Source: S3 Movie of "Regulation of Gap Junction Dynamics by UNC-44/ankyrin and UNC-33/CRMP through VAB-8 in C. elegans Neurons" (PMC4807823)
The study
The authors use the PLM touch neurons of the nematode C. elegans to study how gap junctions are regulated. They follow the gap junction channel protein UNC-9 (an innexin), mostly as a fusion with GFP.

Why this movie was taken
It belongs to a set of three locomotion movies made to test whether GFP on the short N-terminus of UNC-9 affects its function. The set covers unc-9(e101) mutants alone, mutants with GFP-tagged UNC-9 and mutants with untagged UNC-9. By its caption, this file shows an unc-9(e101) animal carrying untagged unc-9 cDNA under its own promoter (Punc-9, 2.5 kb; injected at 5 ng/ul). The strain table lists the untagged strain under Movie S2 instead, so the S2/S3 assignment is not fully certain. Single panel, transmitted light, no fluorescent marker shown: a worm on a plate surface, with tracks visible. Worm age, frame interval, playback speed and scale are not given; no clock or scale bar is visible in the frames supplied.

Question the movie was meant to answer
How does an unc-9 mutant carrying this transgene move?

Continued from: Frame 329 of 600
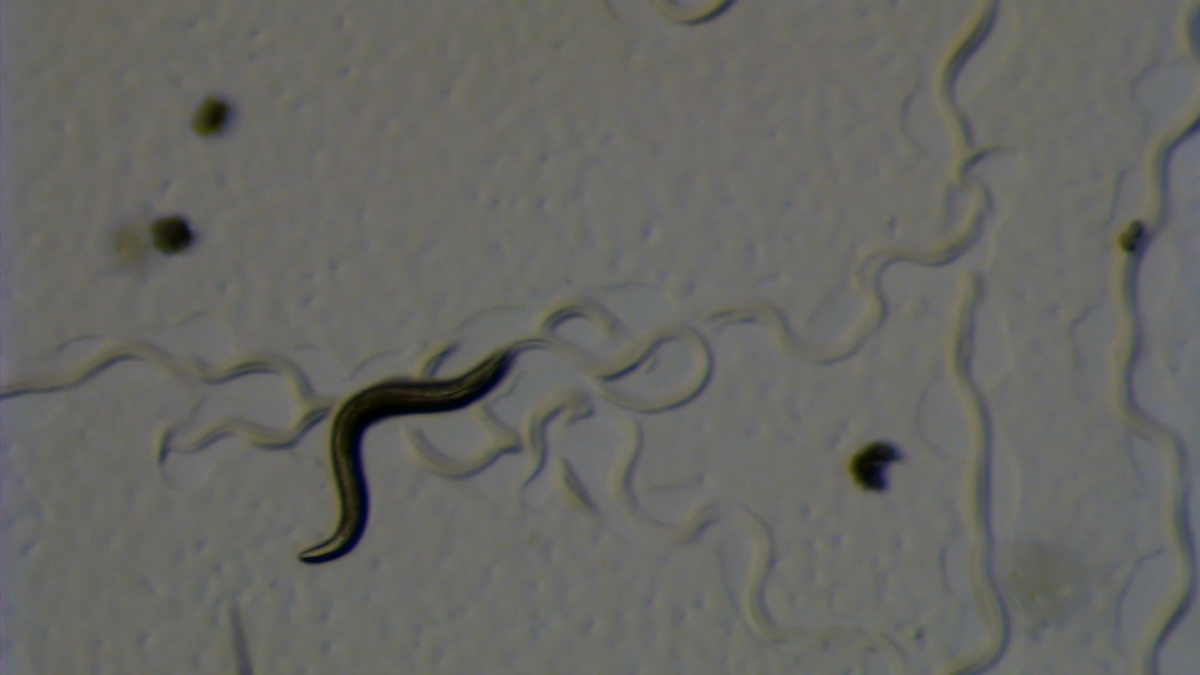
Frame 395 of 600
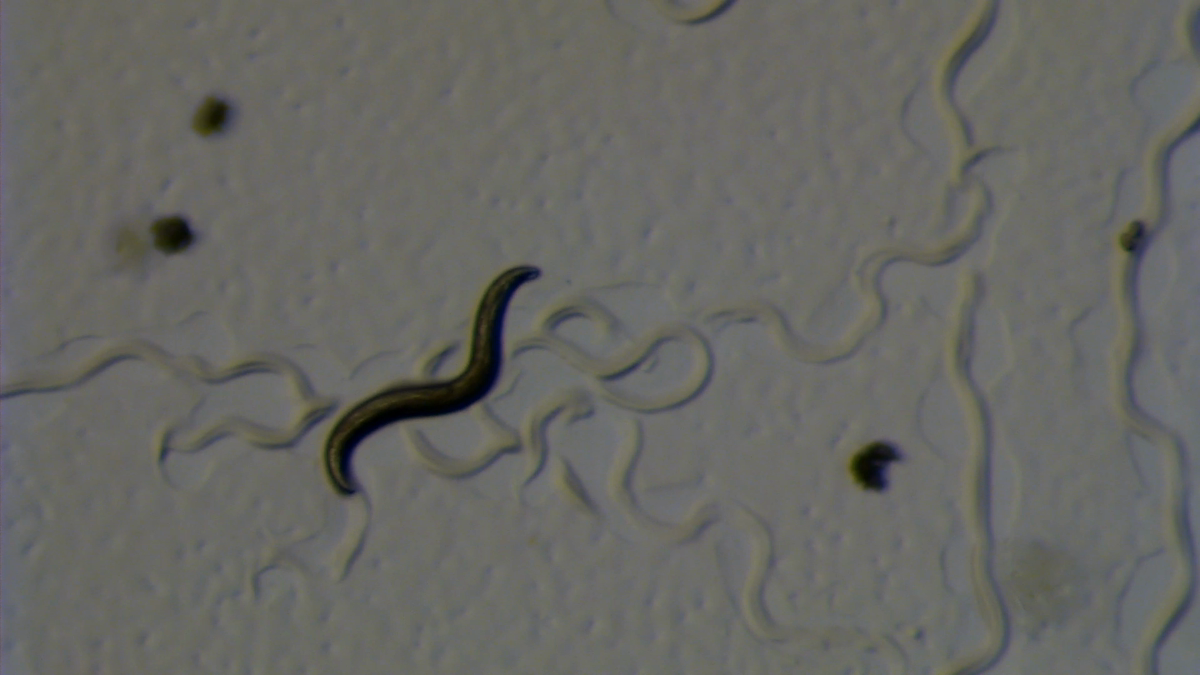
The locomotor circuit answers a second touch by switching from forward crawling to reversal. The head is still extending when the pick crosses the nose tip and then the region just behind it. The worm then backs off, and keeps reversing after the pick is gone, by roughly 40% of its length at a fairly even pace.

From other work, ALM and AVM detect gentle anterior touch, while ASH, FLP and OLQ detect nose touch. Because the pick crosses both regions, either pathway may be recruiting AVD and AVA, which suppress the AVB-driven forward state and engage A-type motor neurons.

The tail swings out of its old groove and starts a new bend, then an opposite one at its tip. The older bends stay almost fixed on the agar as the body passes through, so the wave now runs headward.

This repeat makes the first response less likely to be chance and supports the head assignment. The smooth switch is compatible with functional UNC-9, but is not a test of PLM-driven escape.

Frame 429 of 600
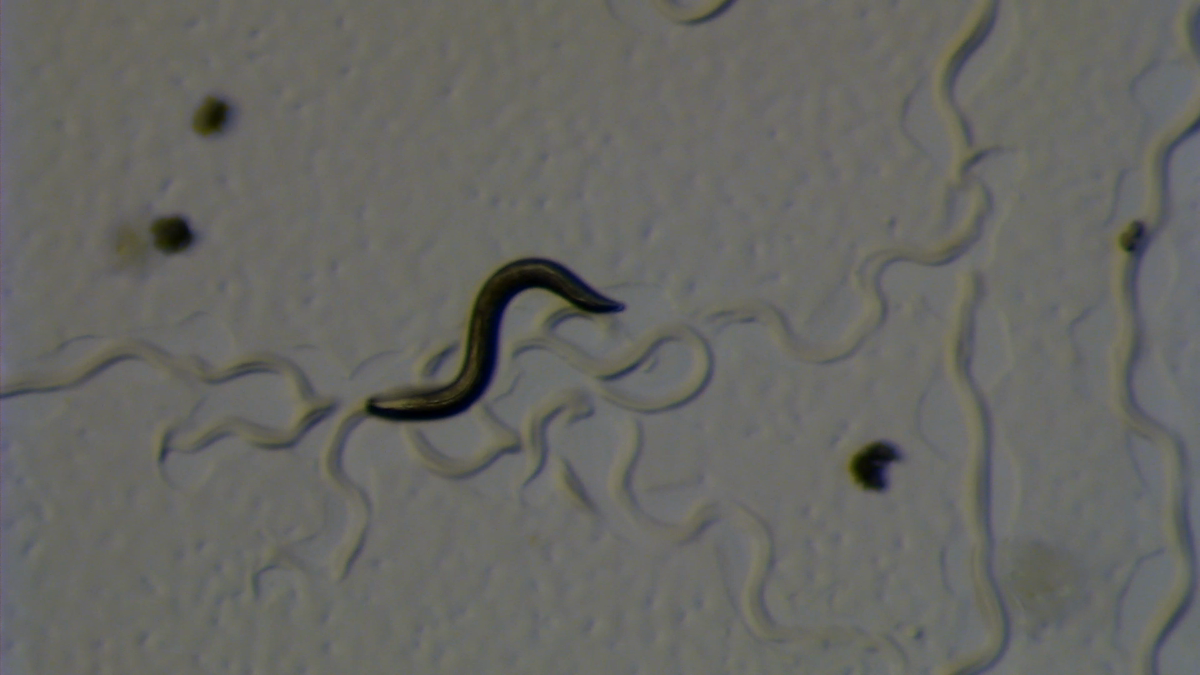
The backward circuit keeps running well after the second touch, but it is losing drive. The worm slides tail-first by roughly another 30% of its length, steadily at first and then at about half that pace, with no full stop or switch to forward crawling. AVA and A-type motor neuron activity is probably waning after the stimulus, as in other work where reversals slow before ending.

The tail extends its earlier flexion into a rounded arch, and its tip then begins a shallow opposite bend. The arch and the next bend stay nearly fixed on the agar as the body passes through, while the old anterior bend runs out at the head, leaving its groove empty. The wave is therefore still renewed at the tail and passed headward.

At the end, the head tip flexes toward the inside of the approaching bend. This may be the arriving wave or an independent head swing before a turn. Smooth coordination during slowing fits functional UNC-9 but does not establish rescue.

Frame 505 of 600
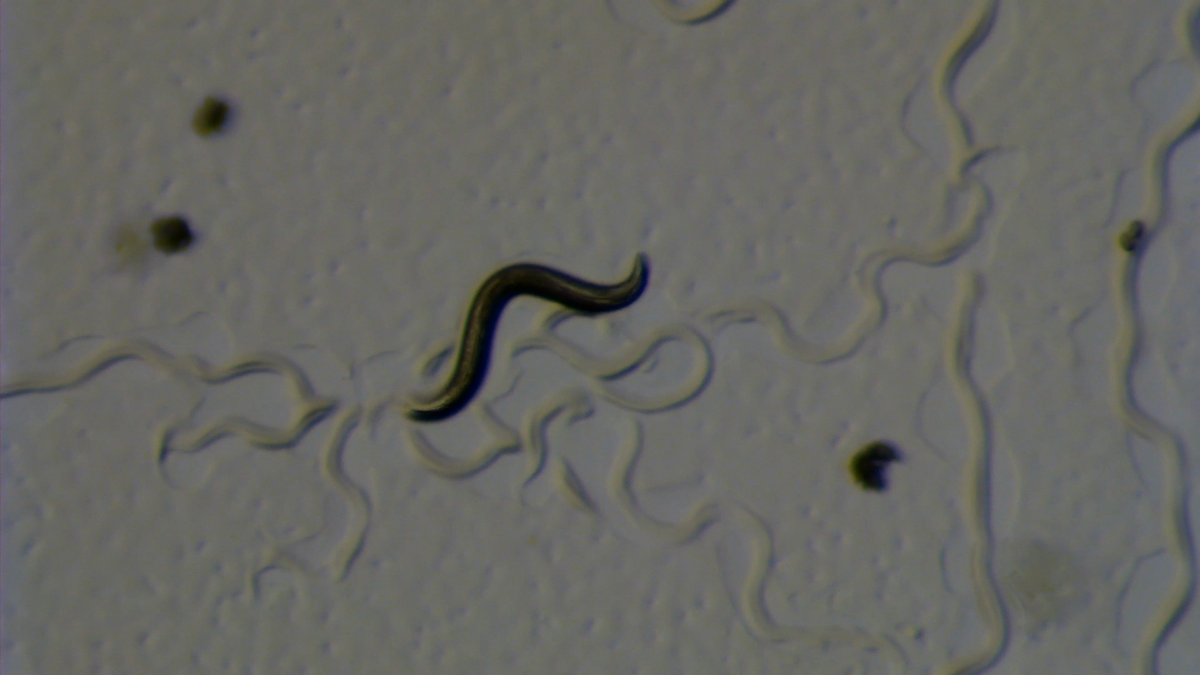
The backward circuit runs down, and the animal briefly switches to forward movement before a third touch sends it into reverse again. The worm slides tail-first by only about another 5% of its length and then pauses, bearing out the waning drive I suggested. The head flexes to one side and swings to the other while the body is nearly still, which favours independent head motor control over an arriving wave. No turn follows; the tail withdraws from its tip position by roughly a tenth of a body length as forward creeping starts. AVB and B-type neurons are probably regaining control. This creep gathers pace just as the blurred pick sweeps over the midbody and then the anterior body, so it may be spontaneous or helped along by a light disturbance; the blur suggests that the pick hovers above, and it triggers no retreat.

The pick then meets the nose tip in focus and stays there while the nose pushes against it. The worm now backs away by roughly 12% of its length, several times faster than the dying reversal, hooking its tail into a new opposite bend.

Contact at the nose makes ASH, FLP or OLQ likely contributors, though ALM/AVM remain possible. The responses and smooth switches are repeatable, but only brief forward movement was tested here.

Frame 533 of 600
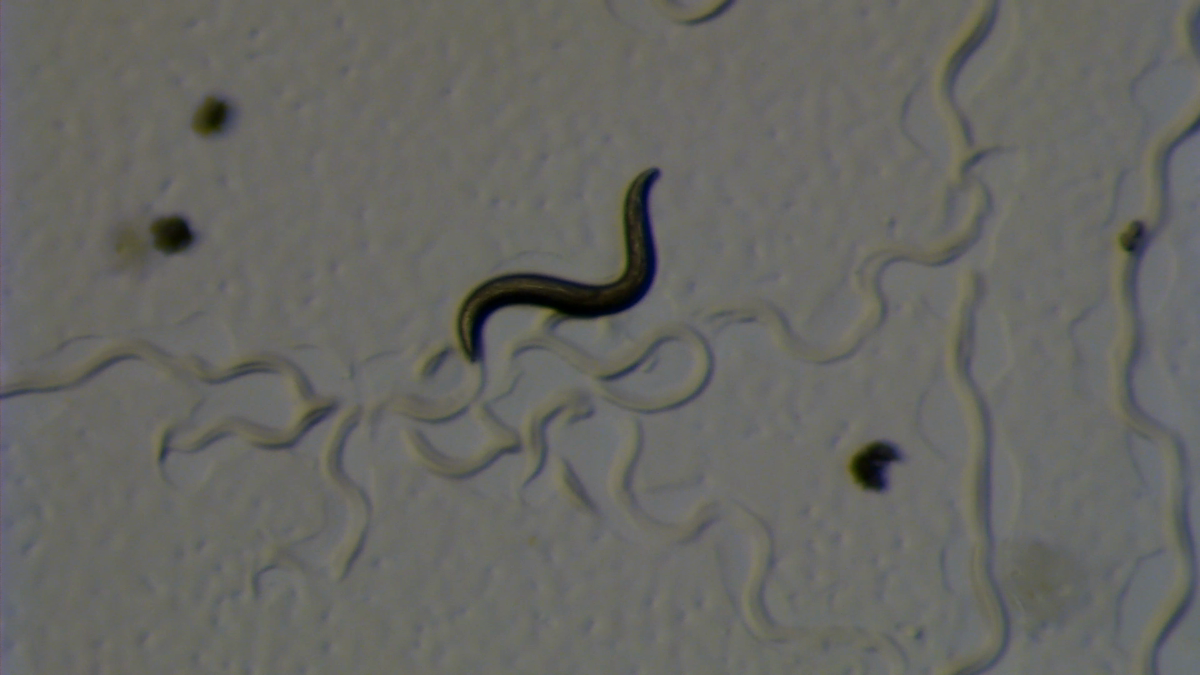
The backward circuit outlasts the third touch and holds its drive. With no pick in view, the worm backs up by roughly another quarter of its length, sliding along its own path at close to 1% of its length per frame and easing only slightly, without stopping or switching direction. AVA and A-type motor neurons are probably still strongly active after the stimulus. The slowing and pause that followed the second touch have not appeared at this stage, so that decay is not a fixed feature of the response.

The tail hook grows into a nearly right-angled bend as the body enters it, and the tail tip then flexes the opposite way. The old bend at the head runs out, leaving its groove empty, and the head curves smoothly into the arch behind it. Contraction is still being renewed at the tail and passed headward. The arch slips only slightly from its earlier outline, so most of the wave is converted into travel.

No turn or forward phase appears here, so the evidence for rescue is unchanged: reversal is well coordinated, but sustained forward crawling remains the stronger test.

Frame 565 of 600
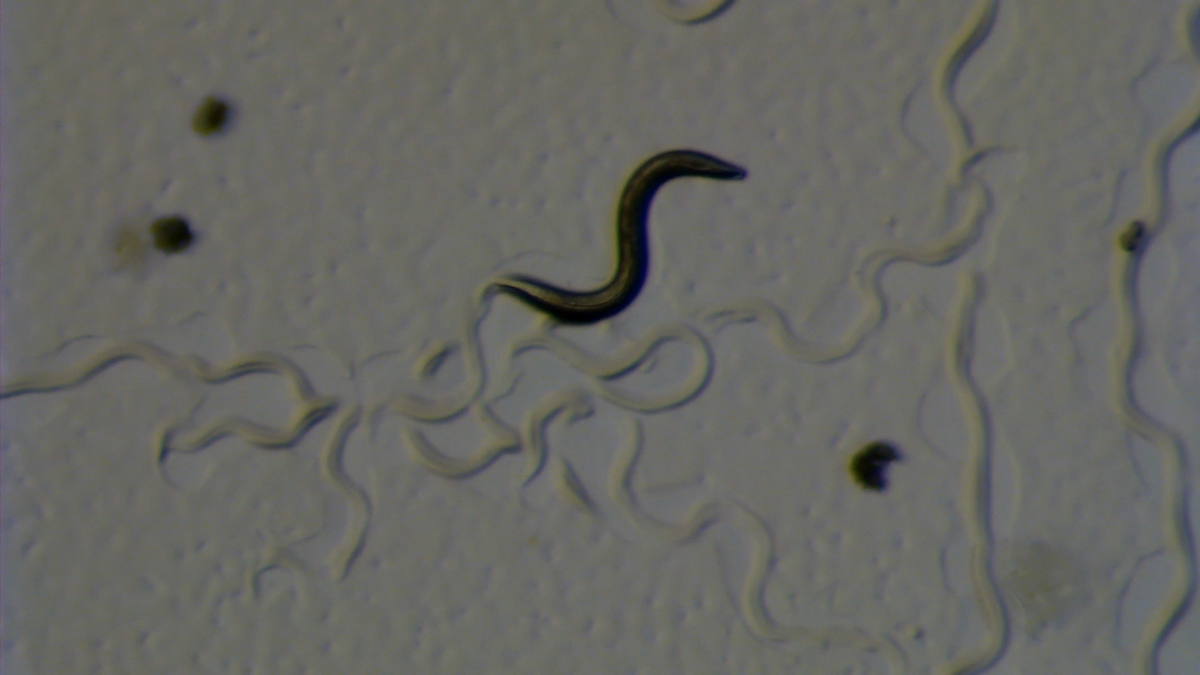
The backward circuit is still running without further touch, and the wave completes another step: the tail's small opposite flexion grows into a rounded arch of nearly a right angle as the animal slides tail-first by roughly another quarter of its length. The body eases partway through, to about two-thirds of its earlier pace, then picks up again. This is the first clear slowing since the third touch, and it does not run on into a pause. Backward drive from AVA and A-type motor neurons is probably fluctuating rather than shutting off.

The old arch runs out at the trailing head, which follows its curve and leaves the groove empty, with no independent swing or turn. The middle bend drifts only a little sideways, so slip remains small and bends keep alternating.

The trailing end looks slender and pale here, so its outline alone would not identify it. It is still the end that was touched at the nose, and the animal has neither turned nor changed direction since, so this is reversal. The coordination is smooth and fits functional UNC-9, though rescue still needs the mutant-alone comparison.

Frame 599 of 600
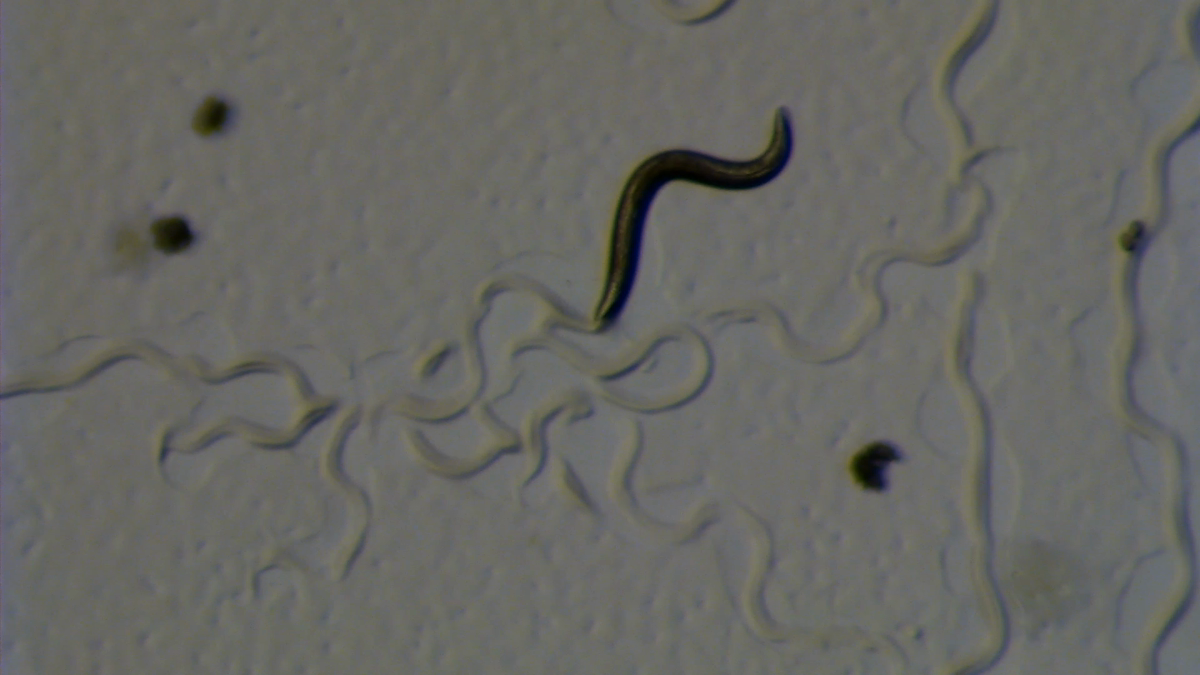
The backward circuit runs through one more wave step without further touch, ending the movie still in reverse. The worm gains roughly another quarter of its length without a pause, perhaps easing a little toward the end. Its leading tail flexes gradually from a slight opposite curve into a nearly right-angled hook, the arch behind it stays almost fixed on the agar, and the old bend runs out at the trailing head. Alternating contraction is still being renewed at the tail and passed headward, so the third-touch response has lasted for most of a body length without stopping. AVA and A-type motor neurons are probably sustaining it.

The outline of the two ends is ambiguous at this size, but the trailing end is the one whose nose met the pick, it is pale inside as the head was earlier, and no turn has intervened. The head assignment therefore holds.

Overall, this animal coordinates bends well in both directions, consistent with functional UNC-9. In the companion film of *unc-9(e101)* alone, over the same number of frames, the worm only creeps backward after a head touch and its body centre travels about 0.7 body length, against about 2.7 here. That contrast favours rescue, but rests on one animal of each kind.

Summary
In *C. elegans*, premotor interneurons select direction, motor neurons alternate dorsal and ventral muscle contraction, and bends pushing on agar propel the body. UNC-9 gap junctions are known to support this coupling. Times are frame numbers, since no interval is given. The worm crept backward and almost stopped, then reversed after the pick crossed its anterior (by 59), for about 0.85 body length. As it stopped, the wave turned round (about 137) and the head folded into a deep, omega-like turn (about 145–221). The worm crawled forward about 1.4 body lengths by 329 and about 1.5 before it was touched again, passing bends from head to tail. The second anterior touch (by 395) triggered a reversal of about three-quarters of a body length, which slowed (429), paused and gave way to brief forward creeping as the pick passed over. Nose contact (by 505) triggered a third reversal, still running at 599 after nearly 0.9 body length. Throughout, bends alternated smoothly and stayed nearly fixed on the agar. AVA/A-type and AVB/B-type motor circuits probably drove backward and forward travel, but no neuron was recorded.

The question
The animal moves in smooth sinusoidal waves, travels both ways with little slip, withdraws from touch and turns without persistent kinking. Frames 221–329 are the strongest evidence, because forward crawling is sustained and bends run from head to tail. In other work, mutants of *unc-7*, whose movement defect matches that of *unc-9*, typically kink before moving one body length forward, and kink and stop soon after starting to reverse (PMC2694797); this animal exceeds that forward limit and reverses smoothly. In the companion film of *unc-9(e101)* alone, with the same number of frames, the worm only creeps backward after a head touch, its body centre travelling about 0.7 body length, against about 2.7 here and 2.6 in the film labelled as GFP-tagged UNC-9. That supports a functional transgene. The S2/S3 uncertainty affects which transgene is tested, but both transgenic animals move well. Limits are one animal per film, no wild type, no calibrated speed, and an assumption that the films share a frame rate. PLM function was not tested.

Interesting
1. Reversals are long: the first and third each cover 0.85–0.9 body length, and the third eases and regains pace without touch (565). Backward drive could be slightly favoured, perhaps through incomplete or mosaic rescue, but strong touch is an equally good explanation. Confidence: low. Test by scoring spontaneous and touch-evoked reversals in wild type, mutant and several transgenic lines, with AVA/AVB calcium imaging.

2. The omega fold and later right-angled steering bend (301) shorten the same side. In other work, touch-evoked omega turns were always ventral (PMC3614513), so this side is probably ventral and the later bend may be ventral steering bias; uneven muscle coupling is the alternative. Confidence: high for the shared side, low for cause. Test by identifying the vulva and measuring dorsal-ventral curvature in many animals.

3. Reversal endings differ: the first led to a deep turn, the second to a pause and forward creeping. Longer touch-evoked reversals more often end in omega turns (PMC3614513), but the first was only slightly longer than the second, so circuit state may matter too. The creeping may also have been helped by the passing pick. Confidence: good for the difference, low for cause. Test with graded optogenetic reversals while imaging RIV and SMD.

